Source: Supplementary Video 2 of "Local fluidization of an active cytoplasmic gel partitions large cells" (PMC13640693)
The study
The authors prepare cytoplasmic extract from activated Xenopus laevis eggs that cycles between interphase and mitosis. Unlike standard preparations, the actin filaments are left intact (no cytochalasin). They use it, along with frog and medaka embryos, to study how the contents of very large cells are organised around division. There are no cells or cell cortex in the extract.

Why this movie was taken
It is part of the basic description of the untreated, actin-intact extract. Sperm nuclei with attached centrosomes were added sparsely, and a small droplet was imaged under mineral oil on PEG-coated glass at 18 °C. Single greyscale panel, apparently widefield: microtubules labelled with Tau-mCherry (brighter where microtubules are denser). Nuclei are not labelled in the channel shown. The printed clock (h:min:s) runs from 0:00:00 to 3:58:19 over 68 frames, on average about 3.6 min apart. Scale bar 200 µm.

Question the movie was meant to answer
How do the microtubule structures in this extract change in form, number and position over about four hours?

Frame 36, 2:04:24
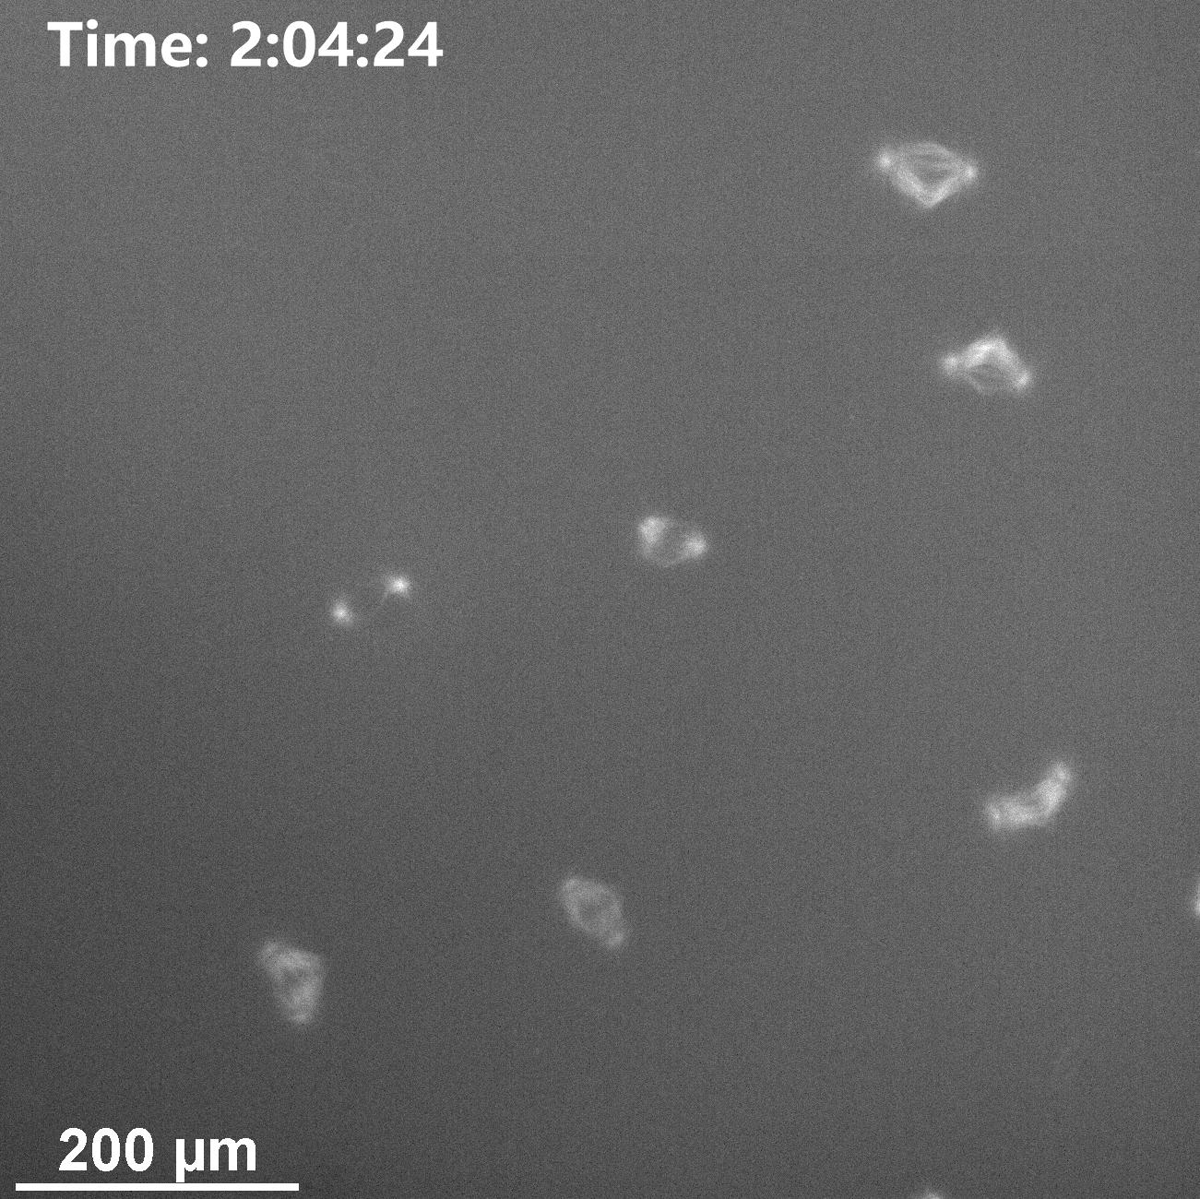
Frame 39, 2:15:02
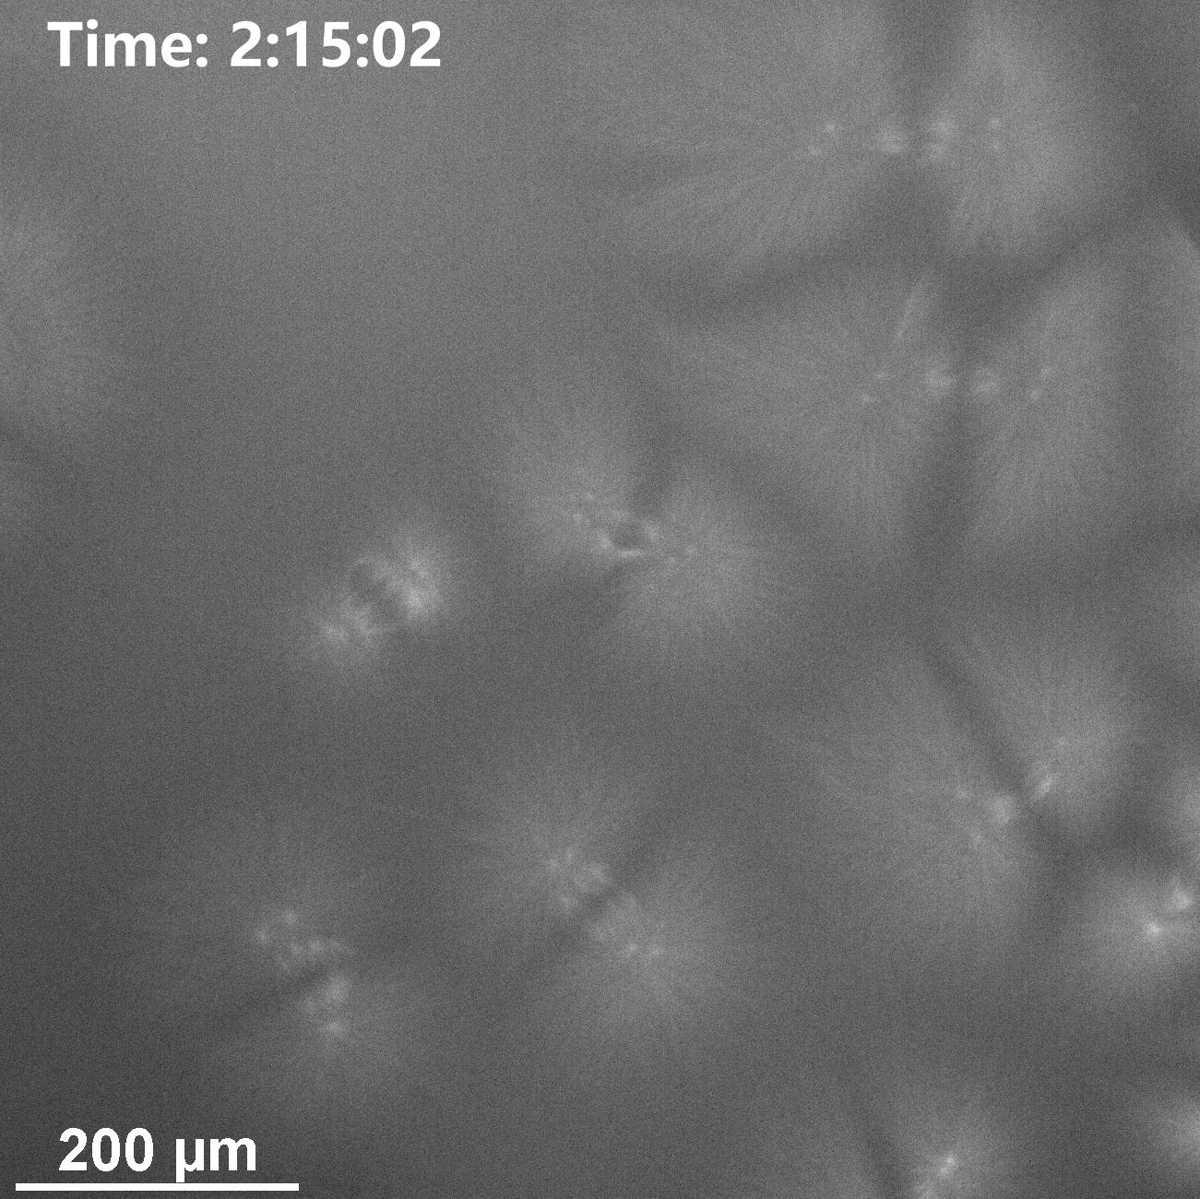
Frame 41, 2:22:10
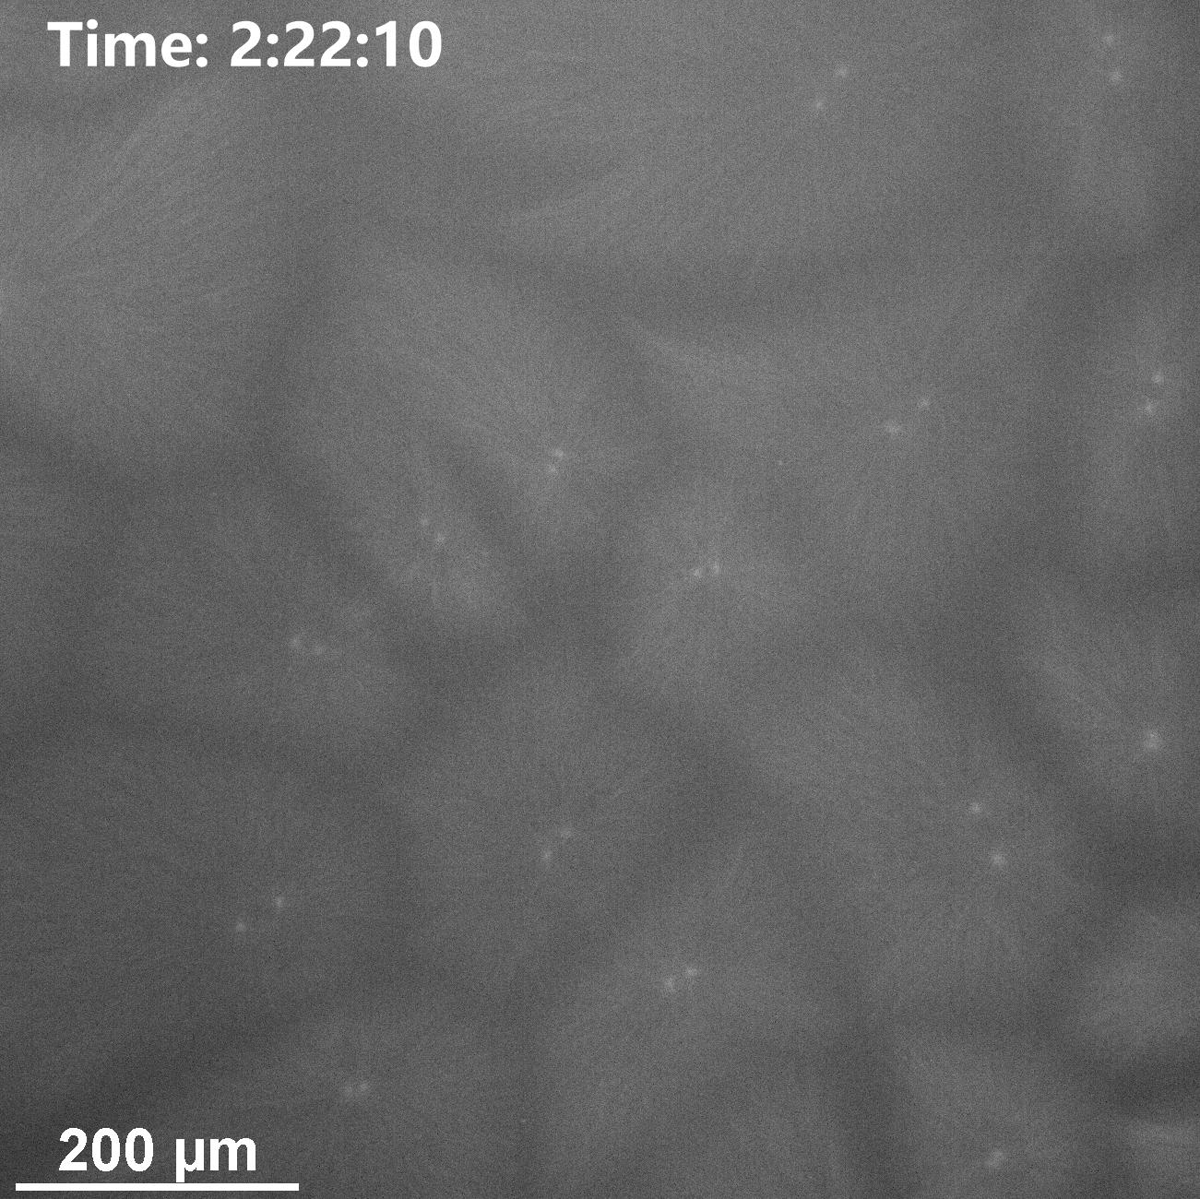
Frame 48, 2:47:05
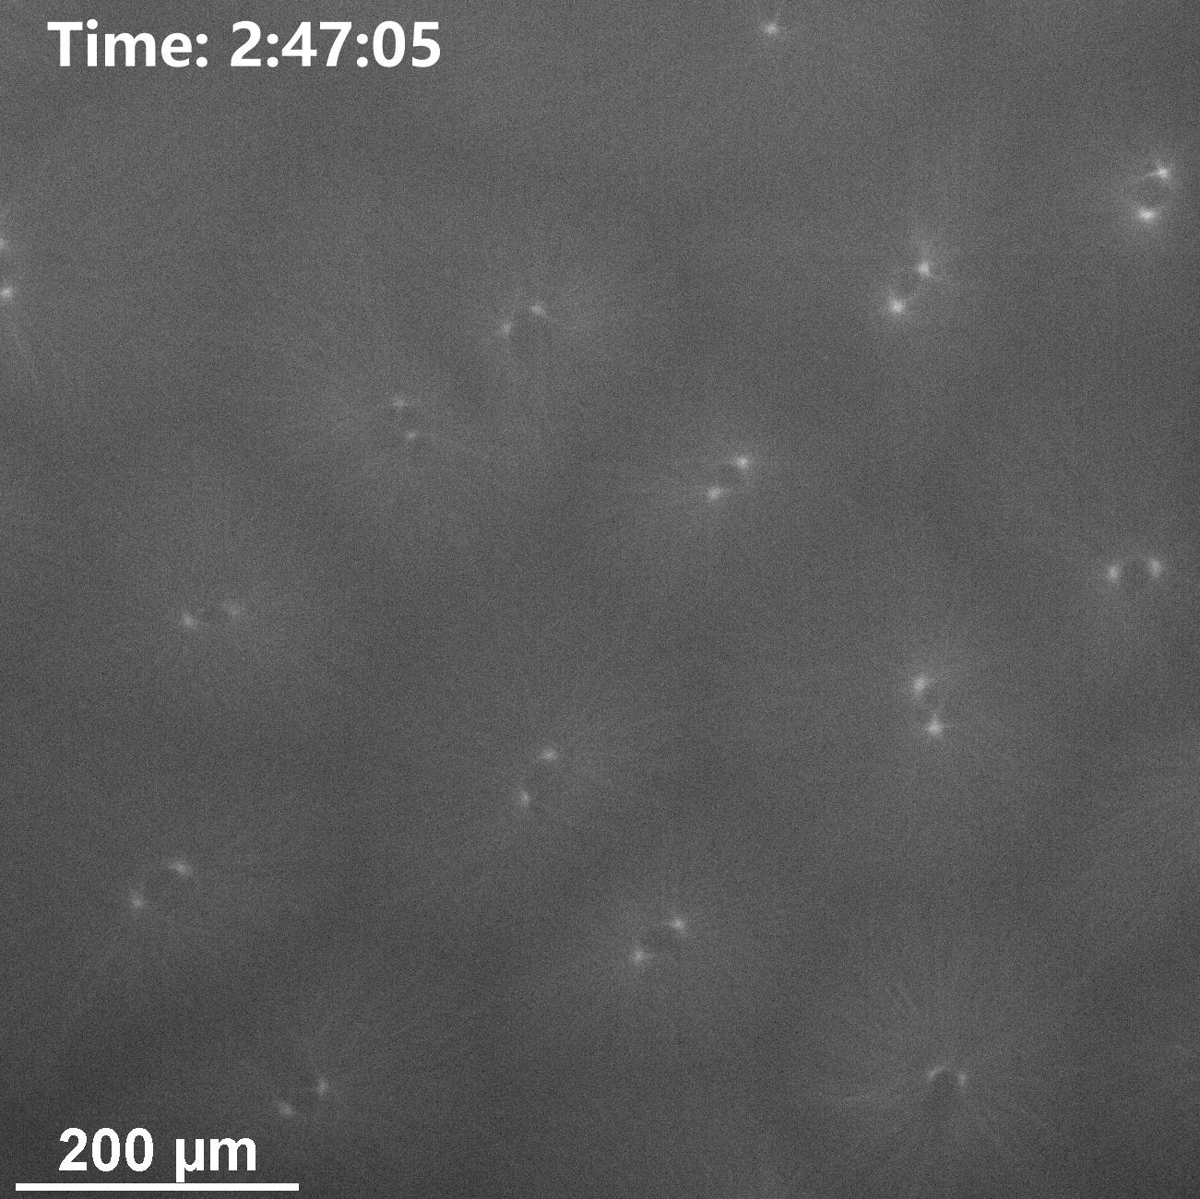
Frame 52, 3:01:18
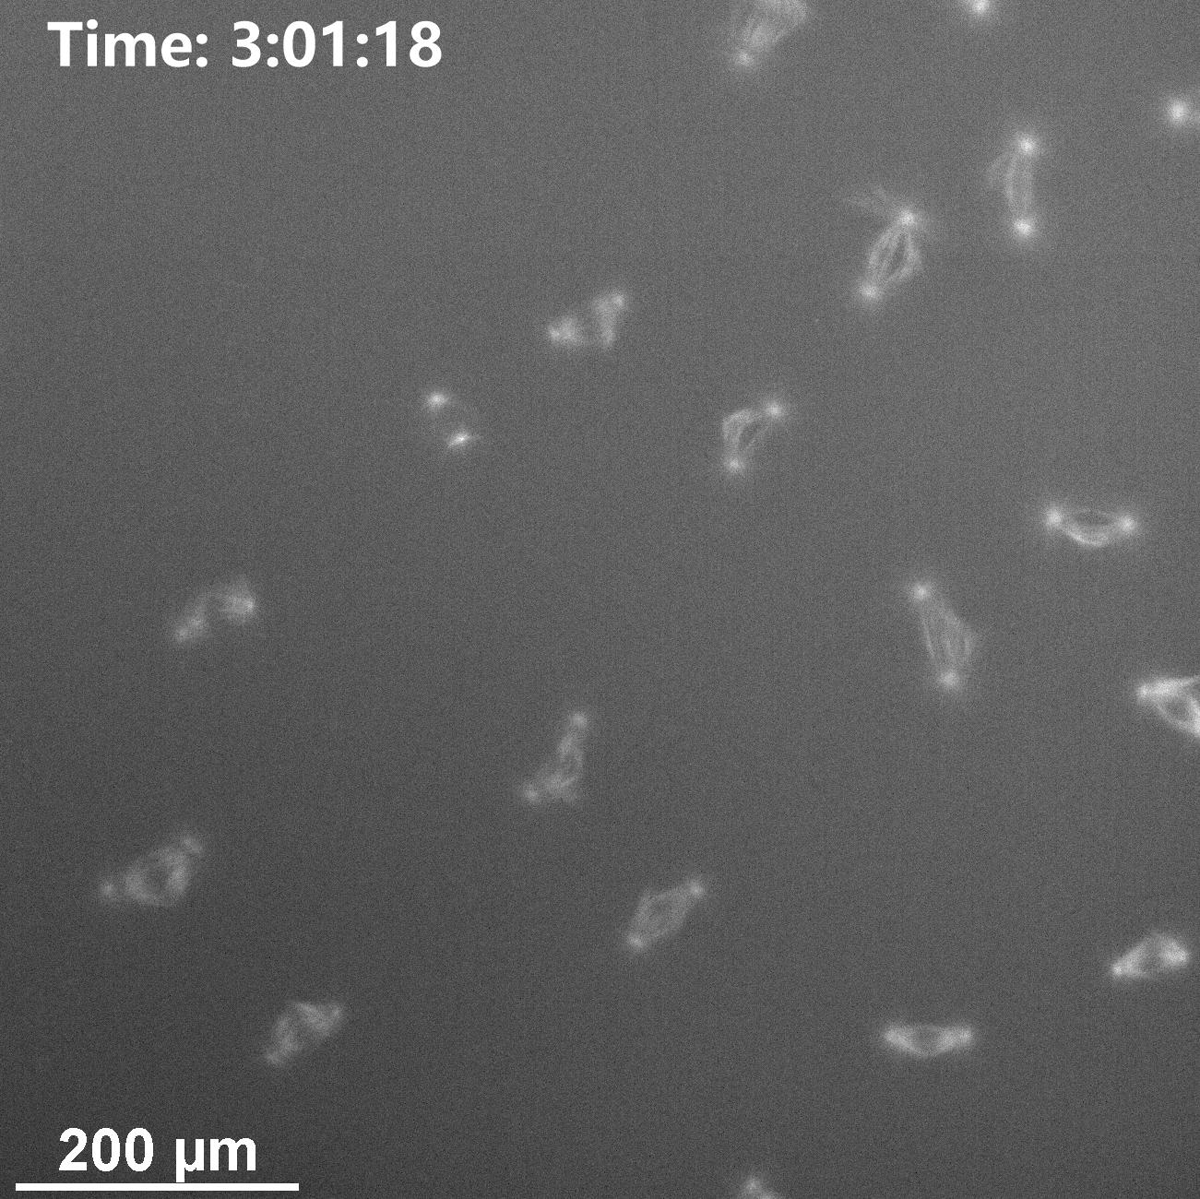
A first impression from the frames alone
Spindles from separate lineages share a preferred axis, which turns by about 90° between the fourth and fifth mitoses. Seen: in the fourth mitosis (frames 50-52), most spindles and pole pairs tilt the same way, rising to the right. This includes nearly all of those at left and lower left. In the fifth (frames 66-68), most tilt the other way, falling to the right. The third (frames 36-37) leans toward the falling tilt in about five of seven. These are estimates by eye, not measured angles. Established: sister centrosomes tend to separate across the old spindle axis, which gives a 90° turn within each lineage. Inference: within-lineage turning does not by itself explain why lineages from different sperm agree. Possible causes are aster-aster contact geometry, strain or flow in the actin gel, or a common stretch axis. If real, a cortex-free cytoplasm has orientational order that alternates with each cycle, a cell-free counterpart of alternating cleavage planes. The notes describe individual 90° turns but not alignment across the field.

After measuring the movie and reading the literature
Division axes align, mostly within few families
In one droplet of cell-free frog cytoplasm, dividing spindles shared a tilt that swung over between the fourth and fifth rounds; most came from one of a few sperm, and new centrosome pairs mostly formed across their mother's axis (23 of 31), so agreement between unrelated families is not established.

The first reader saw the tilt correctly. At the fourth mitosis 11 of 15 spindles rise to the right (mean axis 38 degrees, order 0.48); at the fifth 23 of 30 fall (149 degrees, order 0.47). The third is too small to test. The swing is 68 degrees as an undirected axis, and its interval just includes a right angle.

Whether separate lineages agree is not established. Three sperm-derived spindles lie fully in the field at the first mitosis, and by following centres I assign one of them 8 of 15 axes at the fourth mitosis and 15 of 25 at the fifth, including the left and lower-left group. Rotating each family at random matches the observed order in 29% and 11% of trials. This test is weak with so few families, so it neither shows nor excludes coupling.

What is seen is a turn within families. Newborn centrosome pairs lie within 30 degrees of a right angle to the mother spindle in 8 of 11 cases at frame 43 and 15 of 20 at frame 58. Exact right-angle turns would give order 0.54 at frame 58, against 0.57 observed. A one-founder actin-intact movie shows the same turn in 6 of 6 daughters, with coordinates read by eye. In the LatB movie the first two pairs also lie across the old axis by eye, and order goes after collapse, so a need for F-actin is not shown. In a further actin-intact movie two daughter spindles turned without being parallel.

Several results go against inheritance alone. By frame 66 only 10 of 24 axes keep the right-angle relation. There the mean axis of other founders predicts better than the mother (24 against 36 degrees), and relatives agree no better than non-relatives. Departures lean towards the common axis (p=0.006 by mother, 0.06 by founder). Field stretch lies roughly along the spindles, but was fitted after order had appeared. Aster shape did not predict axes.

So inheritance is the likely source of order at birth of the pairs (0.8), less surely of the late fifth-mitosis order (0.55); the mechanism is untested. The reader's idea of a cell-free counterpart of alternating cleavage is supported in kind; the claim about unrelated lineages is not. Many-founder droplets would decide. No axis statistics appear in the source text read, but its figures could not be opened. The nearest paper opened concerns ascidian spindles in whole cells.

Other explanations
1. Common stretch, flow or other coupling between families. For: late M5 results above; stretch axes 49 deg (CI -23/+20) in M4 and 124 deg (-12/+21) in M5, 11 and 26 deg from the mean spindle axes (13 and 23 centres). Against: alignment already exists at the start of both fitted windows; founder-rotation p=0.11-0.29. Order of cause untested. Probability of a real secondary role 0.25.
2. Aster shape or contacts. Voronoi long axis against newborn pair axis: median difference 53 deg (11 asters, frame 58) and 80 deg (3, frame 43), so no support. Crude proxy. Probability as main cause 0.05.
3. Chance agreement of founder axes. Compatible with the data (p=0.11-0.29) and part of the main explanation.
4. Artefact. Fitted rotation is 3-4 deg over each window, and spindles in one frame differ in direction. Merged or mismarked poles can affect a few pairs. Probability 0.02.

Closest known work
Nearest opened: PMC5319837 (passages). Ascidian embryo spindles align with the long apical axis of the cell, some rotating about 90 deg. Same: spindle orientation across successive cleavages. Differs: cells with cortex and shape. What is left here as new: the mother/daughter turn and shared tilt measured in a cortex-free extract, in one droplet.
PMC13640693 (opened in part): the source; no axis statistics found.
PMC12979205 (keyword search inside): extract and embryo partitioning; only hit was injection methods.
PMC7759381 (passages): aster and F-actin co-movement; nothing on pair axes.
PMC5062000 (passages): cleavage-orientation review; no frog rule in the passages returned.
PMC10911390, PMC10627822: search abstracts only, not opened.
PMC3031131: unavailable. Pierre et al. 2016 (division-pattern models) seen only as a reference in a check. The right-angle alternation of frog and fish cleavages is established knowledge, not opened here, so priority cannot be judged firmly.

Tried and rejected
Voronoi long axis: no fit. Distance decay: 0.71 for one M4 pair under 120 um and 0.52 for 8 at M5, then 0.14-0.23 with no trend. Automatic backward tracking mislinked several pairs, so pairs were re-marked at frames 43 and 58 and one merged pair dropped. Growth of order during interphase: not clear. Shuffled-turn null p=0.003-0.10 ignores shared ancestry; mother- and founder-level flips used instead. LatB and media-10 axes were viewed, not measured. All 40 calls are used, so no further test could be run.

